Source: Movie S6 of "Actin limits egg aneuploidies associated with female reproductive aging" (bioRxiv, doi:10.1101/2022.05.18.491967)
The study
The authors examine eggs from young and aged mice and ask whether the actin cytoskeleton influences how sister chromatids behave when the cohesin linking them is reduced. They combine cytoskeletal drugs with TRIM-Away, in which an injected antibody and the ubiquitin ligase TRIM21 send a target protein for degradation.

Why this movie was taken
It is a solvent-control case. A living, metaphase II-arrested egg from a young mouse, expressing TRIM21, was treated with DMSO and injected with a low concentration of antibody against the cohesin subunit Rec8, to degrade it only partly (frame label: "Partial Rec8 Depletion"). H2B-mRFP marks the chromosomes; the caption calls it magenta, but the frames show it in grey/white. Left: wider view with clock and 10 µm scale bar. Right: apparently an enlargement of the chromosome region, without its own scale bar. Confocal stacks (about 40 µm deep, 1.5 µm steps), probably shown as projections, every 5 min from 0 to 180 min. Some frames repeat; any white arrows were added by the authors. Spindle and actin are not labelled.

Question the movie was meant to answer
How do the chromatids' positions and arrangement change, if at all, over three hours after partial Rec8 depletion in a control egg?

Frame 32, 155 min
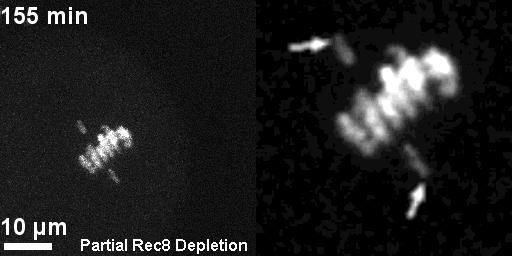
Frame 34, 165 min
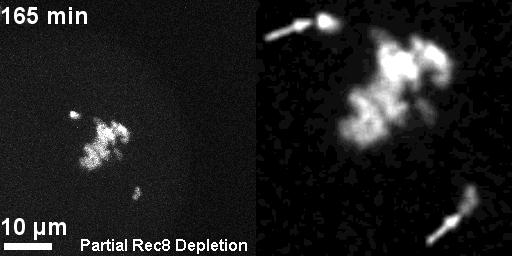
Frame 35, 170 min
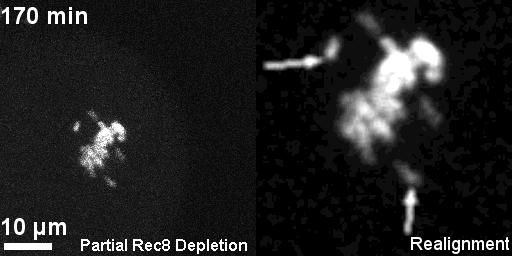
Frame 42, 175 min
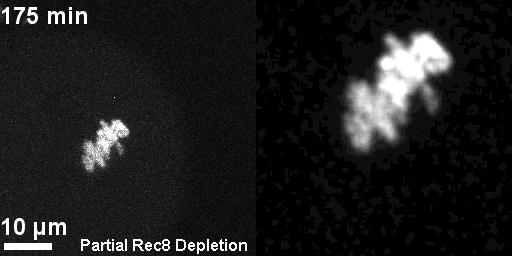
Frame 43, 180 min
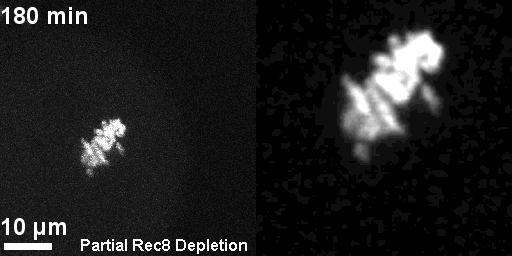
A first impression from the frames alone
Three of four displaced bodies return to the plate in the same 5 min, which suggests a spindle-wide event. Seen: at 170 min (frame 35) four dim bodies lie off the plate: the two arrowed chromatids, a faint body beyond a peg near the brighter end, and a dim body on the opposite side. At 175 min (frame 42) the two arrowed ones and the faint body are no longer separate, and the fourth lies closer to the plate. The arrowed pair had already begun inward from opposite sides together between 165 and 170 min. Inference: independent attachment turnover on each chromatid should give scattered return times. A joint return fits a shared cause such as brief spindle shortening, a pulse of polar ejection force, a global change in microtubule attachment stability, or an inward push by spindle actin. The notes describe the pair's reversal but not that the return is collective. Depth drift could hide one body, but hiding three at once is less likely.

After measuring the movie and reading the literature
Three stray chromatids rejoin together; shared cause unproven
In one mouse egg three of four stray chromatids rejoin the chromosome plate within the same five minutes, but they did not start inward together, and four eggs are too few to tell a shared cause from coincidence.

The decisive test, return times in all eggs by fast 3D tracking, cannot be run on these movies, and the test that could be run does not settle the matter.

A metaphase II egg with partly degraded cohesin sheds single chromatids, and in control eggs many come back. The first reader noticed three of four coming back at once and read this as a spindle-wide event.

The step is real. Frames 35-41 are one frozen 170 min image and frame 42 is the next time point. At 170 min the two arrowed chromatids lie 6.4 and 6.2 µm from the plate on opposite sides, a faint body about 5.5 µm out and a fourth 4.1 µm out. At 175 min three are gone and the fourth touches the plate. They most likely merged: plate signal rises by more than the separately segmented bodies carried, and plate shape stays roughly the same. Clipped projections make this supportive, not proof.

The collective reading is not supported. Between 160 and 165 min the upper arrowed chromatid has stalled while its partner still moves out, 10.4 to 12.1 µm. Between 165 and 170 min the pair moves in while the faint body detaches outward. They share an arrival interval, not a turning time. At about 1.2 µm/min, a chromatid within 6 µm can be absorbed inside one step, so coarse sampling can make arrivals look simultaneous.

Other eggs are mixed. A three-body step occurs in 2 of 4 scored partial-depletion eggs: this one and S14 (three bodies at 150 min, none at 155). The other nine S14 returns and all four S5 returns are single; the S3 pair never returns. Against my reading, S6 alone gives p = 0.03, two paired bouts occur in S6, the pool gives p = 0.055-0.068, and S7 has an unscored two-body return. For it, dropping S6 gives p = 0.41, and treating the presumed sisters as one unit gives 0.24 pooled; yet simulated power is only 0.29, so this absence is weak.

I favour excursions not timed by a spindle-wide event (70%), with coupling between sisters next (15%). The paper already reports the returns, 62% in DMSO against 31% in cytochalasin D, and Fig. S4a prints this sequence; I found no mention of joint timing. The authors require merging for at least 10 min, but the movie ends 5 min after the first merged frame. Cycles of attachment and detachment are known for Drosophila chromatids. The cause here is untested: microtubules, poles, kinetochores and actin are unlabelled.

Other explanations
1. Sister-pair coupling (similar excursion timing or residual tether) plus one coincidental faint body: 15%. For: opposite-side paired departures and returns in 2 bouts of S6 (135-145 and 150-175 min). Against: turning points differ by one frame; the S3 pair never returns and S5 bodies return separately. Sister identity is inferred. 2. Spindle-wide event (shortening, polar ejection pulse, global attachment change, actin push): 12%. For: 3 of 4 merge in one step, 3 of 3 in S14, pooled p near 0.06. Against: in S6 the faint body moves outward while the pair moves in. Uniform spindle shortening alone would scale all distances, not bring two bodies to the plate while the fourth changes 5.2 to 4.3 µm. Poles unseen, so not excluded. 3. Bodies leave the stack or are hidden by rotation: 3%. Against: plate signal rises, plate shape roughly unchanged, pair came from opposite sides. No z-stacks to check.

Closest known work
Nearest: PMC9858517, the published version (passages opened). Same: the same data, with chromatids transported back to the equator, 62% vs 31%. Different: no statement of joint timing in the passages read. What is left as new is only the count of bodies arriving together (3 of 4 here, 3 of 3 in S14), unproven as more than coincidence. PMC6168270 (passages opened): Drosophila, isolated chromatids undergo cycles of attachment and detachment driven by error correction; same kind of motion, mitotic, no joint return in passages read. PMC3149067 (passages opened): uncoordinated cohesion loss and scattering in arrested human cells. PMC12618256 (passages opened): same kind of REC8 degradation system; no hit for realign or synchron. PMC11423871 (abstract excerpt only): long-range repulsion perpendicular to the spindle axis, so not axial return.

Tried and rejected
Frozen frames as the source of the jump (35-41 identical, 42 is a new time point). Depth loss (plate signal rises). Tilt. Checks picked up label text or the scale bar as bodies or main mass; the constant S6 label value was discounted and other movies redone with cropped regions. The 'faint-lane tip' of a check caught the arrowed body at 160-165 min and was not used. A check crop missed the S14 plate; repeated in a check. Permutation test: a constructed joint return gave p = 0.0008, but simulated power at the real sample size is 0.29; counts are few, hand-scored from checks, and the null ignores distance from the plate. S7 and S10 were not scored.

